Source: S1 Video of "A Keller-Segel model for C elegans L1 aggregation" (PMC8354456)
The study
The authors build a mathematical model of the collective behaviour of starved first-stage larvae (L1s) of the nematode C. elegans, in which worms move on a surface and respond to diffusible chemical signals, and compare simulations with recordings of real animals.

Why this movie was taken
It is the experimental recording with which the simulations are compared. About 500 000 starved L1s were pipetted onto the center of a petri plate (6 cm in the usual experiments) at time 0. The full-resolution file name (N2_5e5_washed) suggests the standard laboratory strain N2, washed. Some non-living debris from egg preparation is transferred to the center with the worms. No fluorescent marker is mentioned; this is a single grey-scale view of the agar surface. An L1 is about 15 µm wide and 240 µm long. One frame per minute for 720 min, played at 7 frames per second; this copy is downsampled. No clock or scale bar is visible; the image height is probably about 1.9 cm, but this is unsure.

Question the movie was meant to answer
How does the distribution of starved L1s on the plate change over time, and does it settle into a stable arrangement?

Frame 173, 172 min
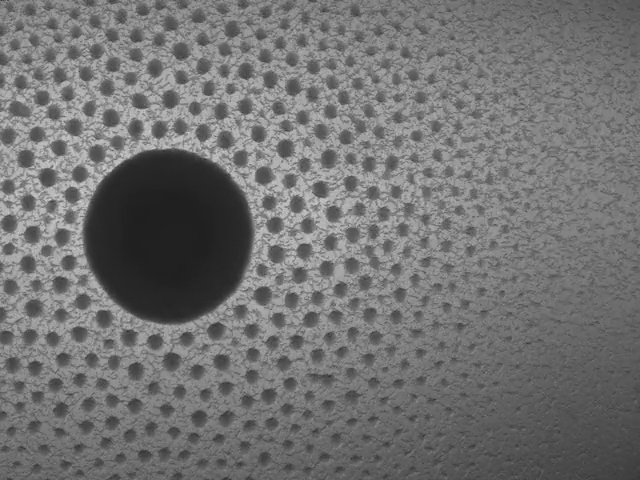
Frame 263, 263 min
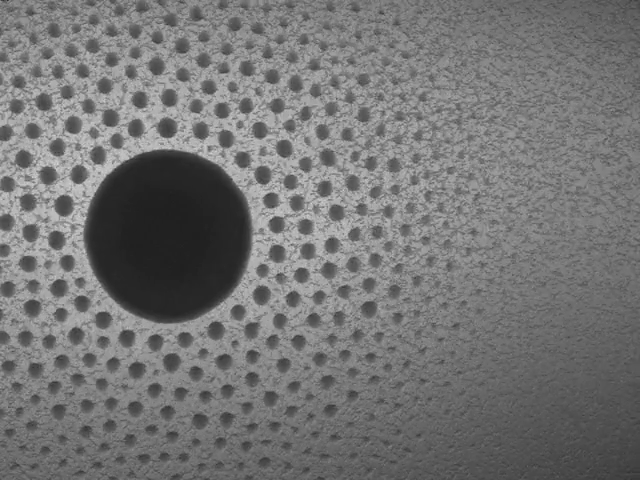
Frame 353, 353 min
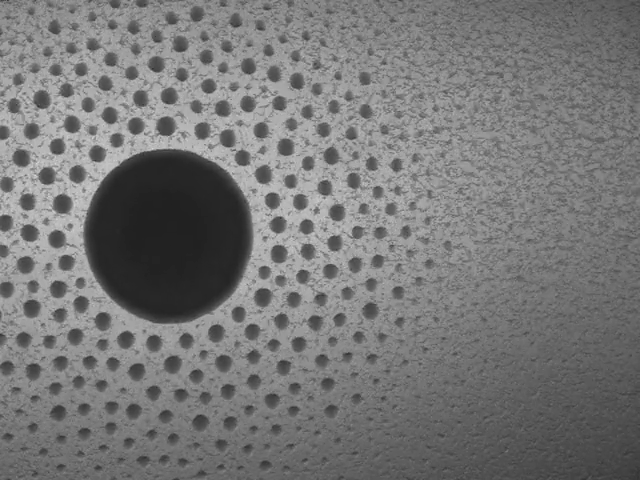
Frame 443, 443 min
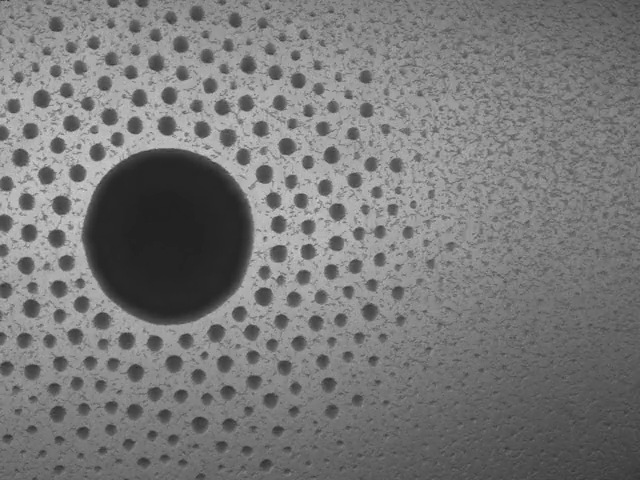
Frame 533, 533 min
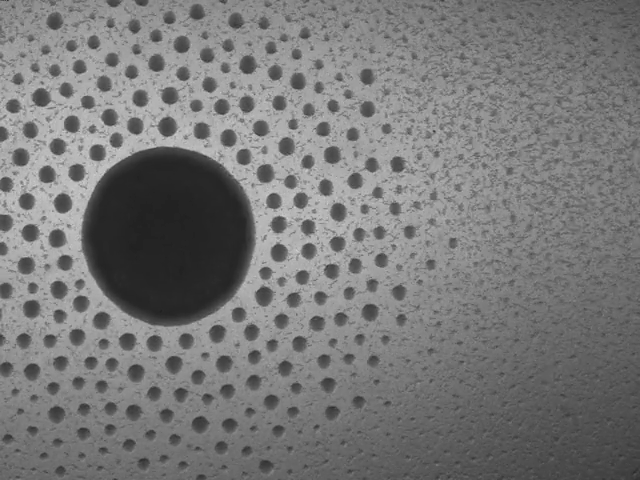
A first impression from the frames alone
Outer larvae clump, disperse and then regather at a smaller scale. Seen: small knots reach nearly 10 mm from the drop by about 172-206 min. Many vanish by about 300 min, and tiny clusters then build up across the same ground until about 600 min. Simple ripening explains the loss but not the return. Inference: a slowly accumulating repellent or attractant, a changing internal state of the larvae, or film drying could each produce this reversal. A delayed chemical field can overshoot, which would make it a damped oscillation.

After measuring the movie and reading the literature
Outer worm clumps dissolve together, then re-form
On one plate, starved young worms far from the drop formed small clumps by about 3.3 hours, gave them up within about an hour, and by 8-10 hours had gathered again into new small clumps although crowding there had not increased.

Untested first: there is one plate, no room record and no single-worm tracking, so neither repeatability nor cause can be settled.

Starved first-stage C. elegans larvae spread from a drop and gather into round clumps. The founding study says that clumps, once formed, do not dissociate, and the source paper says they change little after the first several hours. At the sparse outer margin of this movie they do both dissolve and re-form.

Knots are visible across the outer field at 170-210 min, only loose worms at 280-290, and tiny new knots by 530-620. Counts at 200, 280 and 601 min run 37, 3, 44 at r 350-390 px and 15, 0, 34 at r 390-430. All 27 angular blocks at r 280-430 fall and recover. Focus and drift do not account for it. The new knots are closer together in both outer zones measured, but smaller only in the nearer one.

The return is the firmer puzzle. Between 290 and 620 min structure rose in 10 of 10 rings while optical density rose in none. At matched density, 6 of 6 testable rings were dispersed earlier and clumped later. So the worms came to clump at a crowding that had not been enough before. Slowing worms, which the authors mention, may explain this; I infer that and have not tested it.

The loss is less clear. It was nearly simultaneous: half gone at 240-260 min in 11 of 11 rings over about 8 mm, too fast and in the wrong order for a substance diffusing through agar from the drop. In the outermost rings knots vanished without a fall in density. But density was lower at the trough in 7 of 10 rings, and only two of four matched comparisons show a large difference. Thinning of the crowd could therefore account for much of the loss. Closer in, below r 240 px, the dip is slight, so I do not claim a whole-plate event.

I hold it about even that the clumping threshold also rose for a time. Room temperature or humidity, or the ethanol metabolism that aggregation needs, are candidates. A damped oscillation cannot be shown from one dip. The simulation with constant worm properties also shows dips at fixed radius, but they sweep outward over many hours as dense clumps migrate.

I found no report of this in the source text, Figs 4 and 7, or the earlier study. Next test: staggered replicate plates in one room with logged temperature.

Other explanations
1. Two ordinary processes: density falls below threshold as worms spread (loss), then slowing worms clump at lower density (return). For: lower density at 290 than 200 min in 7 of 10 rings; slowing noted by the authors. Against: density equal or higher at the trough in the 3 outermost rings, where knots were still lost (r 410, 0.060 to 0.061; 430, 0.054 to 0.060; 450, 0.050 to 0.059); near-simultaneous loss. Overlap in knots may hide worms and mimic part of that outer rise. Probability 0.35.

2. Density alone, falling and then rising (the first reader's refuter). Against: lower at 290 then higher at 620 in 0 of 10 rings by optical density, 1 of 10 clump-weighted, 0 of 10 worm-scale. Probability 0.03.

3. Front diffusing through agar from the drop. With D=1e-5 cm²/s it covers 2-3 mm in 30 min and reaches the inner zone first; half-loss spans 8 mm in 20 min and is not inner-first. Probability 0.04. Gas-phase or locally made cues remain possible.

4. Damped oscillation. Only one dip seen; the passages of S2 Text returned do not mention oscillation. Not testable here. Probability 0.07.

5. Clumps drifting through fixed rings, as in simulation S6, where aggregate area at fixed radius also dips and returns (r 1.2-1.4 cm 0.222, 0.073, 0.246; 1.4-1.6 cm 0.158, 0.102, 0.151; 1.6-1.8 cm 0.118, 0.070, 0.114). There the troughs move outward over 14.4, 21.7 and 34.4 h as dense structures migrate. In the movie knots fade in place and give way to loose worms. Probability 0.03.

6. Ripening, film drying or a focus/light artefact: ripening does not give the return; drying alone is one-way; sharpness and drift argue against artefact. Together 0.05.

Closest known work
Nearest: PMC4445038 (opened). Same behaviour and similar assay. It states that aggregates, once formed, do not dissociate (metastable for at least 24 h) and only merge; that early density fluctuations come and go in the first hour; that a threshold density is needed; and that disks turn to stripes over 1-4 days as ethanol runs out, reversed by adding ethanol. What is left as new: at the sparse margin, knots that lasted about an hour or more dissociate at about 4 h and new ones form by 8-10 h without added ethanol and at no higher density. A reader could class the first knots as long-lived fluctuations near threshold.

PMC8354456 (source, opened): slowing and a density threshold; no reversal.
PMC6379388 (passages): rising humidity changes worm networks into aggregates through surface tension; a different system.
PMC12665682 (review, passages): no dispersal and return in the passages seen.
PMC7202895, PMC6522220: search openings only; feeding and oxygen systems.

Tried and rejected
My first claim of a plate-wide threshold change was narrowed: the dip is slight inside r 240 px, and the pooled equal-darkening comparison mixed different radii. Repeated within rings, it supports the return in 6 of 6 testable rings but the loss strongly in only 2 of 4. The earlier statement that outer rings lead is weak and is not used as evidence. The inner loss of a tenth of aggregates is part of a steady decline. Sigma-2 counts and spectral peak wavelength were too texture-driven or unstable. Literature searches found no match.

